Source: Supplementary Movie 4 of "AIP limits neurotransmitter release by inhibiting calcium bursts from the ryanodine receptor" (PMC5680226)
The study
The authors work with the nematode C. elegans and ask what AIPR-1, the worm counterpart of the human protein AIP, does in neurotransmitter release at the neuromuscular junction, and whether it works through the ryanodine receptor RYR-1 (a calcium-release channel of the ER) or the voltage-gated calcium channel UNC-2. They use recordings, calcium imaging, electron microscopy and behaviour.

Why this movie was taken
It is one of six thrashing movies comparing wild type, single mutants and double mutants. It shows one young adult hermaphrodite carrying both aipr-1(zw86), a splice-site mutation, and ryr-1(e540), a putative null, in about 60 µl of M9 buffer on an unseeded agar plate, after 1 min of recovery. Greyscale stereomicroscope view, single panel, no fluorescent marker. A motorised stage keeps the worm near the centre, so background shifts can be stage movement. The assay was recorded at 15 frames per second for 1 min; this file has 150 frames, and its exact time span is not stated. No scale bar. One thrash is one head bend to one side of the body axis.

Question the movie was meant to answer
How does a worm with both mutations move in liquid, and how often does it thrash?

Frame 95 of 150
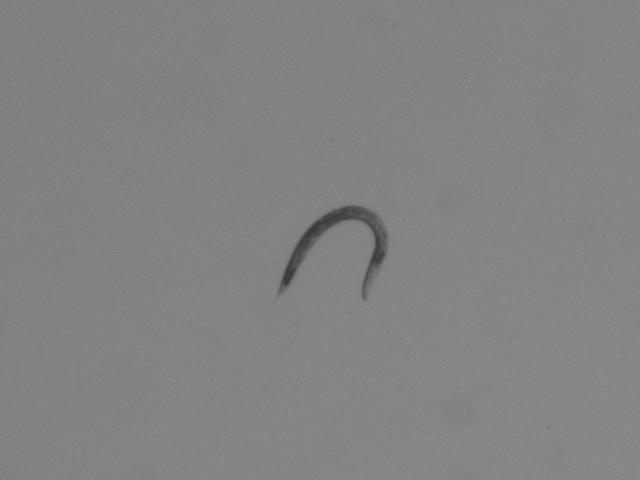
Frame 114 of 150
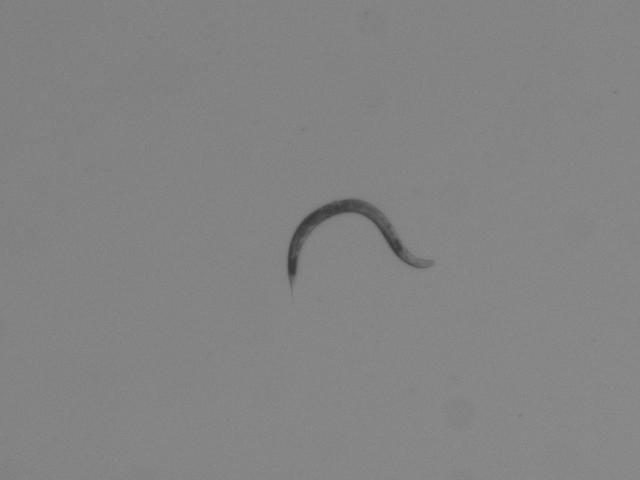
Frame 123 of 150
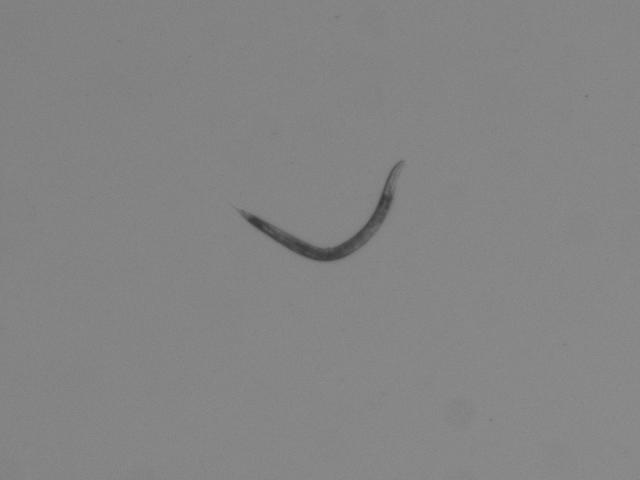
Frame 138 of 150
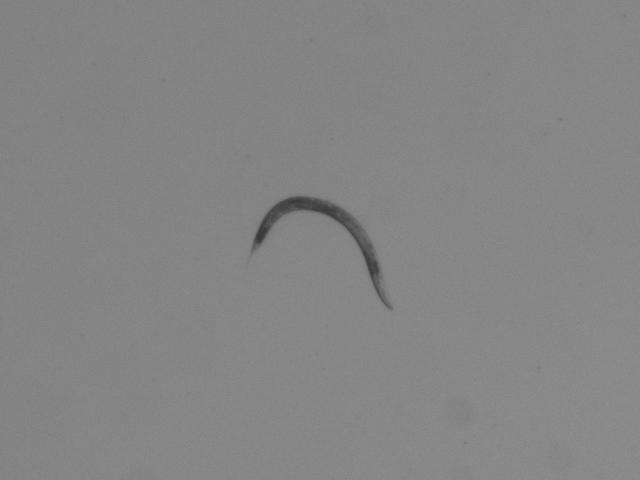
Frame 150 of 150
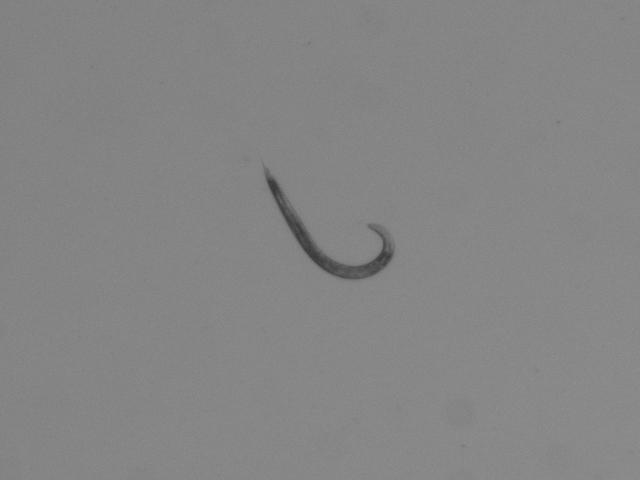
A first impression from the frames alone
The head holds a bend while the neck and body do not join in. Seen: at frames 141-145 the pale head region is sharply hooked to the ventral side while the body behind it is nearly straight. The posture hardly changes across 142-146 by the notes, and by frame 150 the neck is recruited into a deep hook. A milder dorsal version precedes it: the head tip is hooked at 128 while the bend spreads into the neck only slowly, reaching a deep anterior bend at 132. Earlier strokes spread within a few frames (52 to 56, 61 to 64). Known: head muscles and anterior body muscles receive partly different motor neurons. Inference: what lapses may be the hand-off from head to body circuits, more than head drive or general muscle strength. A voluntary pause or early synaptic tiring remain possible.

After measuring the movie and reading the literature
Slow mutant swimmers pause with only heads bent
In the two films of swimming worms lacking the calcium-release channel RYR-1 (one worm each, with and without a second mutation), the worm sometimes stalled for about a third to two thirds of a second with its body straight and its head starting or holding a bend.

Two things could not be tested: whether the effect holds across animals, since there is one worm and about 10 s per genotype, and what causes it, since no neuron or muscle is imaged. What follows describes films, not strains.

The worm carrying both mutations does stall near the end of its clip. In frames 140-148 its body is almost straight while its head bends more and more to one side; the neck joins only as the film ends. The frames are not duplicates and the worm is not drifting. The head-to-neck delay of this stroke is 8-10 frames, against 0.7-5.7 in the other strokes apart from the disputed one at 120-132. That earlier event has the posture, but its delay is long only at low thresholds or with the most anterior head window; otherwise it is ordinary.

The ryr-1 single mutant shows the same kind of stall three times, for 5, 7 and 10 frames. Wild type, aipr-1 and aipr-1 unc-2 show only single passing frames, and unc-2 is too coiled to use. So stalls occur in 2 of 2 RYR-1-deficient worms and 0 of 3 informative others. They take 10-11% of frames in the former, counted with the head bent, and about 1% in the latter. Proportional slowing would not change that fraction, so these look like real pauses. The match between ryr-1 and the double fits the paper, where the two do not differ in thrashing or evoked current.

The first reader's idea, a failed hand-off from head to body, has little support: only 1 of 5 stalls has a clearly abnormal delay, one more has a modest one, and three are ordinary. Where measured, the wave then travels on at about its usual speed. A simpler reading is hesitant initiation of the whole stroke under weak drive, which is inference. A rival is that stalls begin deep turns: 3 of 5 lead into a coil, loop or deep hook, and a fourth is cut off while deepening. All 5 stalls fall late in their clips, so tiring is not excluded, although the known minutes-long quiescence in liquid has uniformly contracted muscle.

The passages read and Fig 4 give rates and currents, not posture. Slow swimming of RYR-1 nulls is well known, and uncoupling head from body by inhibiting the neck has been shown. What remains is a small postural detail of a known phenotype. Scoring stall time in the full recordings of all worms would settle whether it is general.

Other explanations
(1) Head-to-body hand-off failure (first reader). For: 1 of 5 stalls (double, last stroke) has a clearly abnormal lag, 8-10 frames. ryr-1 stall 129-138 has the longest lag of that worm in most settings (5.5-5.9 frames against up to about 5), a modest excess. Against: the other 3 of 5 have ordinary lags at firm thresholds (double 4.9; ryr-1 4.4-5.0 and 2.4-3.0); the posture is also in the ryr-1 single mutant, which the first reader named as partly refuting. Likelihood 0.12.
(2) Start of a deep turn. For: 3 of 5 stalls lead to a coil, near-closed loop or deep hook (ryr-1 101-105 to 110-113; double 125-129 to 135-136; ryr-1 129-138 to 142-145), and the last double stall is deepening when the clip ends. Against: ryr-1 117-123 is followed by an ordinary bend, and the ryr-1 loop at 62-68 had no long stall before it. Likelihood 0.20.
(3) Quiescence or fatigue. For: all 5 stalls are late in their clips. Against: known quiescence in liquid lasts minutes with uniformly contracted muscle (PMC2834598), and full bends follow the stalls. Likelihood 0.06.
(4) Passive bend or tracking artefact. Against: head curvature rises during the stall and is plain in raw frames. Likelihood 0.02.

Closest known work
Nearest: PMC7644089 (opened, passages): unc-68 (ryr-1) null and promoter-1 deletion have markedly reduced thrashing; nulls also have more tail curvature and more backward crawling. Same gene and swimming assay; no head-bent stall in passages read. Left as new: only the description of the pause posture, in 2 worms.
PMC7054344 (opened, passages): same allele unc-68(e540); low thrashing, crawling frequency 0.22 vs 0.35 Hz in wild type; averages only. It also says untreated worms of each strain kept swimming rapidly, with swimming less smooth for short intervals after an hour; no posture given.
PMC5780042 (opened, passages): inhibiting neck muscle or B motor neurons stops head bends passing the neck while the tail oscillates. Head and body can be uncoupled, but there the tail keeps beating; here the body falls still.
PMC2834598 (opened): minutes-long quiescence in liquid, scored irrespective of head movement; different time scale and muscle state.
PMC4099128 (opened, passages): hockey-stick posture in larval lethargus; similar shape, different stage and state.
PMC8560089, PMC8626090, PMC7478975: search abstracts only.

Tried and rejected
First segmentation script gave no output (rerun as 15). First ryr-1 kymograph had head and tail swapped after frame 69, which looked like tail-to-head waves; corrected by end brightness. First-crossing lags made the precursor stroke look delayed 8.5 frames and gave 10.6 for a ryr-1 stroke; last-crossing at firmer thresholds reduced them to 4.9 and 5.6-5.7. One other double stroke (neck onset 90.6) gives lags from 0.7 to 6.8 depending on window and threshold, so single lags carry errors of several frames. The wild-type loop at 109-110 and single-frame stall at 116 were inspected, as was aipr-1 unc-2 frame 80, a passing posture. The idea that a slow worm merely gives more straight frames was dropped in its simple form, because the fraction also rises.

